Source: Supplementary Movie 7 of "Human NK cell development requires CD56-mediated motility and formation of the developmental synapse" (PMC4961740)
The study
The authors film human NK cells and their precursors on EL08.1D2, a mouse stromal cell line that supports NK cell development in culture. They track the cells and test what the surface protein CD56 (NCAM-140) does in their behaviour and maturation.

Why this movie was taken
It is the control of a pair. CD34+ precursors from human blood were differentiated into NK cells for 21 days on stroma with cytokines, in the continuous presence of either mouse IgG (this movie) or a CD56-blocking antibody (the companion movie). Cells were then moved to fresh EL08.1D2 stroma without cytokines for 4 h before imaging. Live confocal microscopy at 37 °C; red is fluorescent anti-CD56 antibody, grey is the transmitted-light image. Single panel, 61 frames; the methods give one frame every 30 s, for 30 min. No clock or scale bar is visible in the two frames seen.

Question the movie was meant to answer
How does an NK cell derived under control conditions behave on stroma over 30 min, does it change position, and how is its CD56 distributed?

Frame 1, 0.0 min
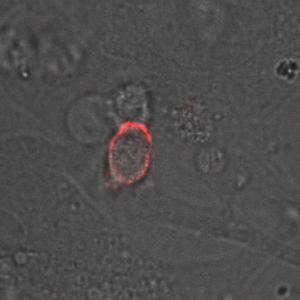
The system is a human NK cell, grown from a blood CD34+ precursor, lying on a layer of flat EL08.1D2 stromal cells whose thin edges and fibres are faintly visible in transmitted light. In culture, such stroma supplies adhesive contacts and signals that support NK maturation, and lymphocytes typically crawl over it by actin protrusion in front and myosin-driven contraction behind. CD56 (NCAM-140) is a membrane adhesion molecule that can bind itself or other partners and signal inward, so it could link contact with movement. This IgG control asks how the cell behaves when CD56 was left unblocked during development; with cytokines now absent, the stroma is the main remaining external support.

The NK cell is moderately elongated, and anti-CD56 outlines its surface with little signal inside. CD56 is already polarised: it is densest at the end abutting a rounded, granular cell with no detectable CD56, and weaker along the sides. That cap may reflect adhesion at the contact, a trailing uropod or folded membrane; clustering by the labelling antibody could also contribute. A small, faintly labelled protrusion at the opposite end might be a leading edge or a tail. One frame cannot tell which, or whether the cell is moving.

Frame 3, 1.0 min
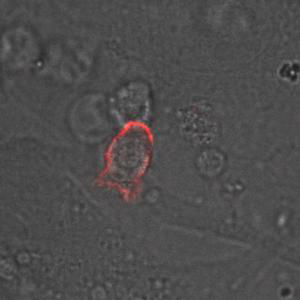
The NK cell is actively extending its free end, so the small protrusion noted earlier now looks like a developing leading edge rather than a tail. Within half a minute that end pushes out a rounded lobe on one side; by 1 min the lobe has been remodelled into a broader, ragged front with two projections, and the body tapers out into it. Growth and reshaping this fast fit actin polymerisation pushing the membrane, although pressure-driven blebbing could have contributed to the first lobe. Shifting from one projection to two suggests that the cell is probing the stroma rather than committed to one direction.

The opposite end stays against the granular cell and keeps its dense CD56 cap, while the new membrane carries weaker, patchy CD56. The cell has therefore lengthened without clearly translocating. A CD56-rich rear, or uropod, is now more plausible, but the cap could equally be an adhesive anchor at that contact.

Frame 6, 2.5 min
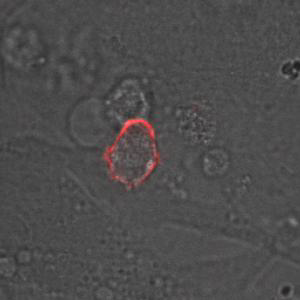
The NK cell withdraws its exploratory front instead of crawling after it. By 1.5 min the two projections have given way to a single tapered end; that end then blunts and shortens, and by 2.5 min the body is shorter and broader, with small points at its tip and along both flanks. Protrusion has therefore become less focused. The new front probably failed to form contacts firm enough to pull against, so actin turnover and cortical myosin contraction drew it back. My "developing leading edge" was thus a transient probe, not the start of sustained migration.

CD56 stays concentrated at the end against the granular neighbour, which itself changes outline, while the free end keeps thinner, patchier CD56. The cap's persistence through extension and retraction shows that this polarity does not depend on the cell being stretched. Because that end has barely moved, an adhesive anchor or a uropod of a stalled cell both remain possible.

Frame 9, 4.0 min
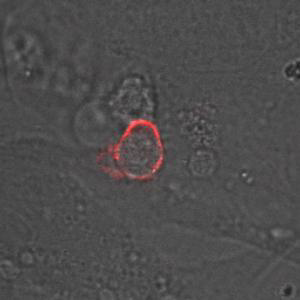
The NK cell redirects its protrusive activity from its free end to one flank, so it is searching in a new direction rather than settling down. First it contracts: by 3.5 min the small points have been absorbed and the body is a compact, smooth ovoid, with only a faint CD56 fringe at the lower flank. Within the next half minute a broad, thin lobe spreads from there, on the side of the pale rounded neighbour. Speed and ragged edge suggest an actin-driven lamella, probably from a local shift in Rac/Arp2/3 activity, although a pressure-driven bleb could have started it.

CD56 marks the lobe only weakly, perhaps because fresh membrane is sparsely supplied, or because a flat sheet lies partly out of focus. The dense cap remains at the granular cell while the protrusion turns sideways, so CD56 polarity is not simply set opposite the current front. That favours a contact-linked anchor somewhat, but a stable uropod remains possible, since the body has barely moved.

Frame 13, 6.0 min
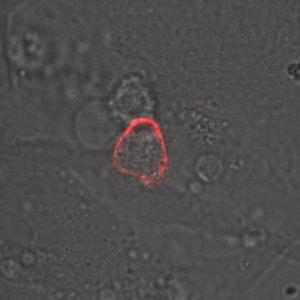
The NK cell sweeps its protrusions across the whole side facing away from the CD56 cap, with none lasting a minute after its peak. The flank lobe reaches about two-thirds of a body width by 4.5 min, then is drawn in within 30 s as the granular body widens toward it. Small lobes appear at both corners by 5.0 min, the opposite corner extends a forked process by 5.5 min, and only a ragged nub remains there at 6.0 min. Such switching suggests rival actin fronts, each probably losing to cortical tension before adhesion to the stroma can stabilise it.

CD56 stays thin on each new process and dense at the granular neighbour, where no protrusion forms. Front and back are thus stable in broad terms while the front wanders, so I overread the sideways lobe as favouring an anchor: a uropod held at that contact fits equally well. The cell samples its surroundings vigorously but still has not travelled.

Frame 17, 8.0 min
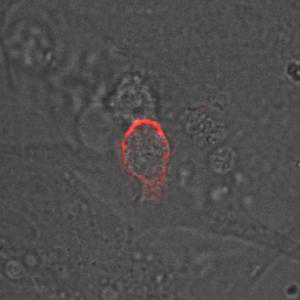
The NK cell concentrates its scattered protrusive activity into one front, again pointing away from the CD56 cap. The ragged nub is absorbed by 6.5 min, and small processes then grow at both corners and spread into a low fringe across the free end by 7.5 min. By 8.0 min a single broad process replaces them, over a third of the body's length, while the wide free end draws in and the body becomes oval. This fits competition between fronts for actin machinery, with one winning as cortical contraction narrows the rest.

CD56 is weak but spread across the process rather than confined to its outline, as expected of a thin sheet whose membranes are viewed face-on; the granular cytoplasm stays behind. That suggests an actin-rich lamella more than a fluid-filled bleb. The cap remains dense against the granular neighbour, with no clear displacement. The cell is stretching along a stable axis, but whether this front grips the stroma and pulls the rear free remains unknown.

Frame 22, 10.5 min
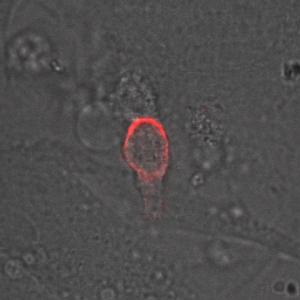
The NK cell abandons its front and rebuilds a longer one on the same axis, so the process seen at 8.0 min was not yet a winner. By 8.5 min it has collapsed into a low fringe with a corner spike, and by 9.0 min the free end is smooth. A new process then emerges, reaching roughly three-quarters of the body length by 10.0 min, with a narrow neck and swollen tip. By 10.5 min the swelling has narrowed but most of the length remains, while the body has slimmed.

Repeated regrowth opposite the CD56 cap suggests a polarity memory that outlasts each protrusion, perhaps held by cortical myosin at the rear. CD56 outlines the swollen tip, which weakens my case for a purely flat lamella: contractile pressure may be inflating it alongside actin growth. CD56 remains sparse there and dense at the granular neighbour. That end has not advanced, so the cell is reaching without travelling.

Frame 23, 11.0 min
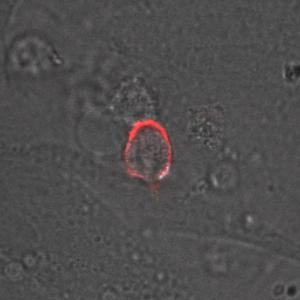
The NK cell is pulling its long process back rather than moving its body into it. Within 30 s the process loses about half its length, its swollen tip disappears and only a thin strand remains, while the free end of the body broadens and flattens around its base. Cytoplasm probably drains back as cortical tension rises and the actin support is dismantled, again suggesting grip too weak to pull against. The surrounding cells also change in sharpness, so a focus shift may hide part of the process and exaggerate its shortening.

CD56 now edges both shoulders of the free end more distinctly, with a gap where the strand leaves. Membrane returning from the process may be gathering there, although the sharper rim could also come from the new focal plane. The dense cap persists beside the granular neighbour; its slight shift toward the free end is too small, given the small shifts of other objects, to count as migration.

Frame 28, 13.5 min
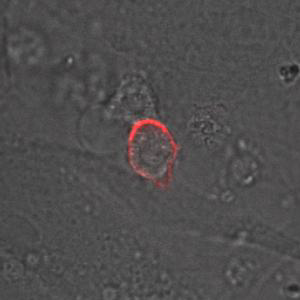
The NK cell finishes retracting its long process, then keeps making small, brief probes before a larger one starts from a corner of the free end. The strand is down to a stub by 11.5 min, and low, CD56-labelled fringes follow. At 12.5 min a pale, rounded lobe seen in transmitted light sits against the free end with almost no CD56, and by 13.0 min little more than a thin remnant is left. This is probably CD56-poor NK membrane, perhaps a bleb or a lobe outside the confocal plane, although loose material is possible. By 13.5 min a blunt process has appeared within 30 s, joined to the flank by a thin CD56-labelled edge, with a small spike further up; granular cytoplasm stays out of it, which fits a new actin-driven sheet, though pressure may help.

The CD56 patches on the free end's shoulders have faded to a thin rim, so any membrane gathered there was soon redistributed, or the sharpness was focal. The dense cap outlasts this quieter phase too, so it needs no large front opposite it. It remains beside the granular neighbour, whose own outline changes, and the NK cell has still not travelled.

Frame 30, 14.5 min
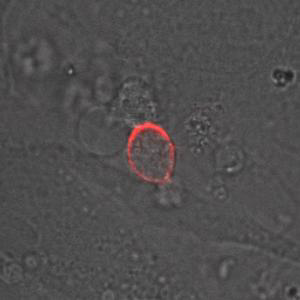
The NK cell shrinks its CD56-labelled corner probe within a minute, although the site may stay active as a CD56-poor lobe. By 14.0 min the flank spike is gone and the corner process is a shorter, ragged fringe, with a faint second fringe at the opposite corner; by 14.5 min only a small CD56-positive nub remains on an otherwise smooth oval. Cortical tension has probably again outcompeted a weakly adherent, actin-supported protrusion.

A pale, two-lobed structure now projects just beyond the nub with almost no CD56. It resembles the pale lobe at 12.5 min, so I would read it as possible NK membrane, sparsely labelled or outside the confocal plane, without excluding debris or another cell. CD56 forms a more continuous rim around the free end, perhaps as process membrane returns to the body, though a focus change could sharpen it. The granular neighbour rounds up and its contact looks narrower, yet the broad CD56 cap persists. That modestly favours a cell-intrinsic uropod over a cap that simply mirrors contact. The cell still has not clearly travelled.

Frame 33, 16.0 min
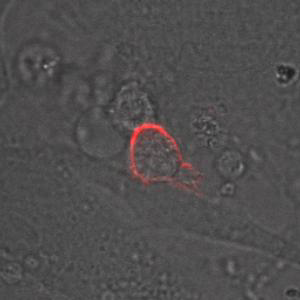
The NK cell rebuilds a front at the corner where its last probe shrank to a nub, so that attempt was a pause at a still-active site rather than an abandoned one. Growth accelerates: a faint fringe at 15.0 min becomes a ragged lobe by 15.5 min, then a splayed process about half the body's length by 16.0 min. Its fan shape, ragged tip and lack of granular cytoplasm favour an actin-driven sheet with stiffer, ribbed edges over a pressure-filled bleb. Meanwhile the free end flattens and the body shortens and widens, perhaps as cortex is drawn toward the new base.

CD56 traces the process's diverging margins thinly, with a brighter short segment where it joins the flank, probably folded or edge-on membrane, though local clustering is possible. The dense cap stays at the granular neighbour, so the front has turned obliquely without pulling that end along. The cell has not travelled.

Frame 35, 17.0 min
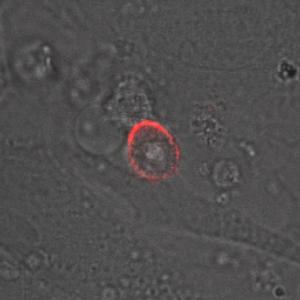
The NK cell dismantles its splayed process within 30 s and rounds up, so the fan-shaped front from 16.0 min also fails to become a foothold. By 16.5 min only a blunt corner marks its former base, with the free end still flat; by 17.0 min that corner has relaxed into a smooth oval. The quick collapse followed by slower rounding suggests that actin support is lost first, then cortical tension evens out the body. Focus also shifts, so thin remnants near the stroma may be hidden.

CD56 now forms a beaded rim around the free end, and the bright segment at the process base is gone, which fits folded membrane better than a stable cluster. The beads could be small folds or microvilli taking up spare membrane, or antibody clusters. Faint CD56 beneath the cap may be sloping surface or internalised protein. The dense cap stays beside the granular neighbour; its slight shift matches that of surrounding objects, so the cell has not migrated.

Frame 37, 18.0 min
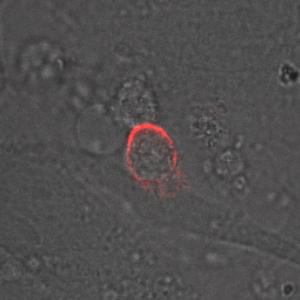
The NK cell ends its rounded pause by sending out a new multi-pointed front, again from the side facing away from the CD56 cap. It stays nearly smooth at 17.5 min, apart from a slight CD56-labelled fringe. By 18.0 min several ragged projections spread from the middle of the free end to the corner that made the splayed process, reaching up to about a third of the body's length. Several projections from one broad region suggest renewed actin assembly, probably a ruffling sheet with finer ribs, rather than one pressure-driven bleb. The focal plane has also shifted, so part of this front may have been present but hidden.

CD56 is sparse and streaky on the projections, and the dense cap persists beside the granular neighbour. The faint CD56 beneath the cap has diminished with the refocus, favouring sloping surface over internalised protein. The cap end still has not advanced, so the cell has resumed probing, not migration.

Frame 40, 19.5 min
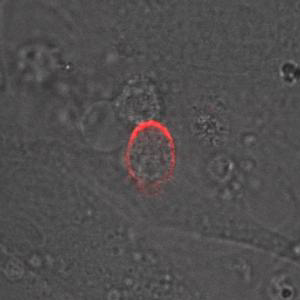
The NK cell gathers its scattered projections into one process, loses it, then restarts in a different place, so another front fails to lead to travel. By 18.5 min the projections have merged into a single tapered process at the corner, roughly half the body's length, while the body slims. By 19.0 min it is gone, leaving a squared free end, and by 19.5 min a short, broad lobe emerges from the middle instead. This again fits competing actin fronts, with cortical tension probably overcoming each before the stroma holds it.

CD56 brightens briefly on the flank near the collapsed process's base, then evens out within 30 s, strengthening the case for folded membrane there. The cap, which at 18.0 min ran further down the flank opposite the oblique front, is now more symmetrical at the end facing away from the central lobe. Cap and front may therefore be loosely coupled, modestly favouring a uropod, though focus or slight body rotation could also explain it. The cap end has not advanced.

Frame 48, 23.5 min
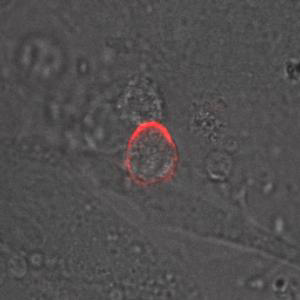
The NK cell runs through three more fronts and keeps none. The central lobe of 19.5 min lengthens within 30 s into a tapered process about 60% of the body's length, but is gone by 21.0 min. A short spike then grows on the flank facing away from the pale neighbour, peaks at 21.5 min and shrinks to a nub. By 23.0 min a rounded process projects from the opposite corner, and 30 s later only a low fringe is left. Actin assembly clearly still works; what probably fails is holding a protrusion on the stroma against cortical tension.

CD56 outlines both longer processes thinly but is denser on the small spike, probably because its membrane is narrow or folded. The cap does not clearly swing away from the spike, which weakens the cap-front coupling I suggested at 19.5 min. The cell ends pear-shaped, narrow at the cap and broad at the free end, as if the CD56-rich end were held or constricted while the rest relaxes. It remains beside the granular neighbour and has not travelled.

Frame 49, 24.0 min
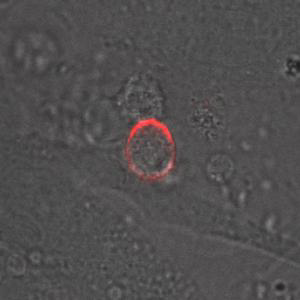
The NK cell takes in the last of its CD56-labelled fringe and evens out into a nearly smooth oval, apparently another rest between probes. The low, ragged membrane at the free end and a faint wisp on the flank toward the large pale neighbour are both gone within 30 s, and the pear shape has largely relaxed. Cortical tension has probably spread across the body as local actin support fades. A pale patch with very little CD56 lies against the opposite corner, like the lobes at 12.5 and 14.5 min, so a CD56-poor or out-of-plane protrusion may persist there. The narrowing at the cap was brief, which weakens my suggestion at 23.5 min that this end was being held or constricted.

CD56 makes a more compact rim around the free end and looks stronger at its corners, perhaps where process membrane has been folded back, although a bright transmitted-light edge overlaps it there. The dense cap persists through the shape change and is slightly angular beside the granular neighbour. The cap end's small shift is matched by that neighbour, so the NK cell has still not travelled.

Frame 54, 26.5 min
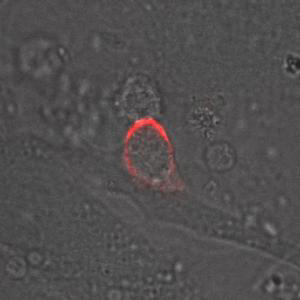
The NK cell ends its rest by building another front at the free end, then spreads it sideways instead of following it. It stays nearly smooth until 24.5 min. Low CD56-positive fringes appear at the free end, then briefly on the flank facing the pale neighbour. By 26.0 min a ragged, splayed process, about a third of the body's length, has grown from the opposite corner. Thirty seconds later it is a lower, broader sheet along the free end, drawn out at that corner, and the body narrows and slants toward it. Actin assembly has probably widened along the margin, with contraction reshaping the cortex.

CD56 is faint and diffuse across this sheet, as expected of thin membrane seen face-on or partly out of focus. The stronger corner signal at 24.0 min has gone, so it may have been largely overlap with the bright transmitted-light edge. The dense cap persists beside the granular neighbour and shifts only with it, so the cell is still probing in place.

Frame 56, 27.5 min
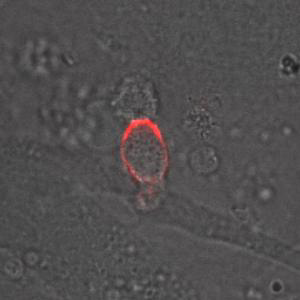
The NK cell swaps its sideways sheet for a single process on the cap-to-front axis, so the corner sheet of 26.5 min also fails to hold. Within 30 s the sheet is withdrawn and the body smooths, leaving a low fringe and a short CD56-positive spike at the free end beside a pale lobe. By 27.5 min a narrow-necked process with a swollen, ragged tip stands there, nearly half the body's length, and the free end tapers toward it. Actin assembly has probably refocused; the neck and swelling suggest that contractile pressure helps, as at 10.0 min.

CD56 is sparse and speckled on the process. The lobe's faint signal at 27.0 min may reflect CD56-poor membrane or focus. Because a labelled process stands in the lobe's place 30 s later, NK membrane is the likelier identity, as suspected for the pale lobes at 12.5 and 14.5 min.

The dense cap remains beside the granular neighbour without independent displacement. A small round cell on the flank away from the large pale neighbour shifts closer, perhaps drifting loosely, but the NK cell has still not travelled.

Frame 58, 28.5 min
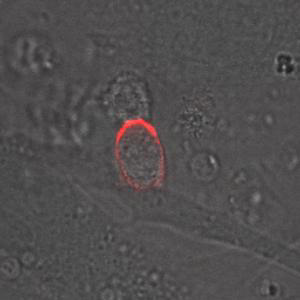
The NK cell takes its necked process back into the body, so the refocused front of 27.5 min fails like the others. The retraction has two steps. By 28.0 min the neck has widened and the swollen tip is gone, leaving a broad cone tapering from the free end. By 28.5 min the cone has collapsed to a low fringe with a small tag at each corner, and the body is oval again. Loss of actin support probably lets the process merge into the cortex before tension flattens it, although focus also shifts and could hide thin remnants.

CD56 is faint and diffuse on the cone, then forms a thicker, weak rim around the free end, which fits membrane being folded back. The pale lobe disappears with the process, strengthening the case that the lobe seen at 27.0 min was NK membrane. The dense cap persists and shifts only with its surroundings, so the cell still has not travelled.

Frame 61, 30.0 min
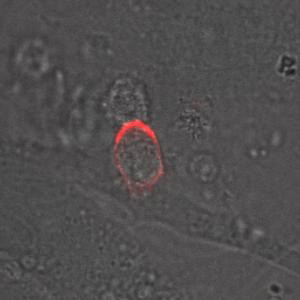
The NK cell ends the movie as it began, probing from the side facing away from its CD56 cap without following any front. By 29.0 min a process with a narrow neck and ragged, swollen tip springs from the corner nearest the small round cell, on the flank away from the large pale neighbour. Within 30 s it shortens into a broad, blunt corner, and by 30.0 min only a slight angle remains there while a short, two-pronged process grows from the middle of the free end. Actin assembly is probably still shifting between sites as cortical tension withdraws each loser; weak grip on the stroma remains my inference, since neither adhesion nor actin is labelled.

CD56 is sparse on both processes and dense in the cap beside the granular neighbour. Over 30 min this control cell is highly active yet stays in place. Its CD56 polarity keeps its direction and strengthens: from the first to the last third of the movie the cap brightens by about 30% while the flanks dim by about 20%, and the cap's edges become more abrupt. Bleaching would not brighten the cap, though a focus change could contribute. Whether the cap is a uropod, a contact anchor or both stays unresolved, and one control cell cannot show CD56's role in movement.

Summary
This human NK cell, grown from a CD34+ precursor, repeatedly tests its surroundings on stroma but does not crawl away. CD56 stays dense in a cap at the end beside a granular neighbour, while protrusions arise mainly from the opposite side.

Early probes lengthen, retract and turn sideways (0.5–6 min). A broad process forms at 8.0 min, and a longer one reaches about three-quarters of the body length at 10.0 min, then is withdrawn by 11.5 min. A splayed process at 16.0 min collapses within 30 s. Further fronts come and go from different sites (18–23 min), the cell rounds at 24.0 min, and probing continues to 30.0 min. Meanwhile the cap slowly becomes denser and sharper-edged.

Such fast cycles fit actin assembly competing with myosin-driven cortical tension. The stroma probably gives too little grip to turn reach into travel, but actin, myosin and adhesion are not labelled.

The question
The movie answers this for one cell. It is very active in shape but makes almost no net progress. Much of its apparent sideways shift, about half a body width by 16.0 min, is drift of the field. Measured against the stroma, the cap stays within about 15% of the body length and the body centre within about a quarter of its width. The cap does slide by about a quarter of a body width along the granular neighbour, which itself moves, and most of that is reversed by 30.0 min. Standing still for 30 min is not unusual: in microwells, resting human NK cells spent on average 89% of their time in arrest periods (PMC3945532).

CD56 forms a lasting cap, with thinner sides and sparse protrusions. From the first to the last third of the movie the cap brightens by about 30% while the flanks dim by about 20%. In the companion movie, the CD56+ cell grown with blocking antibody travels more than two of its body lengths in 20 min. So these two single cells do not by themselves show that blocking CD56 reduces movement; that needs many tracked cells.

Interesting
1. The CD56 cap persists through rounding and sliding, and strengthens. CD56 is known in the uropod of migrating NK cells (PMC7358009). In the paper's movie of a tethered CD56bright cell, a CD56-dense end stays by one stromal spot while CD56-poor lamellae sweep around, so uropod and anchor may be one structure. Yet in the companion the CD56-dense end faces the direction of travel for much of the time, so density alone does not mark the rear. I am confident of persistence, less of the cause, because antibody crosslinking or focus could contribute. Test with monovalent Fab or tagged CD56, photobleaching, and ezrin or myosin markers.

2. Protrusions carry little CD56 (8.0, 16.0, 30.0 min), and some pale lobes almost none (12.5, 14.5, 27.0 min). CD56 may be held back from new fronts, or thin or out-of-plane membrane may simply look dim. Confidence is moderate, and whether every pale lobe is NK membrane is unproven. Image CD56 against a general membrane dye in three dimensions and compare their ratio.

3. Fronts usually collapse within a minute or two, yet regrow opposite the cap. Polarity may outlast each front while adhesion fails. I am confident of the cycling, but the mechanism is a guess. Combine an actin reporter with adhesion imaging, then inhibit ROCK or Arp2/3, or add integrin ligand, and measure front lifetime and displacement.

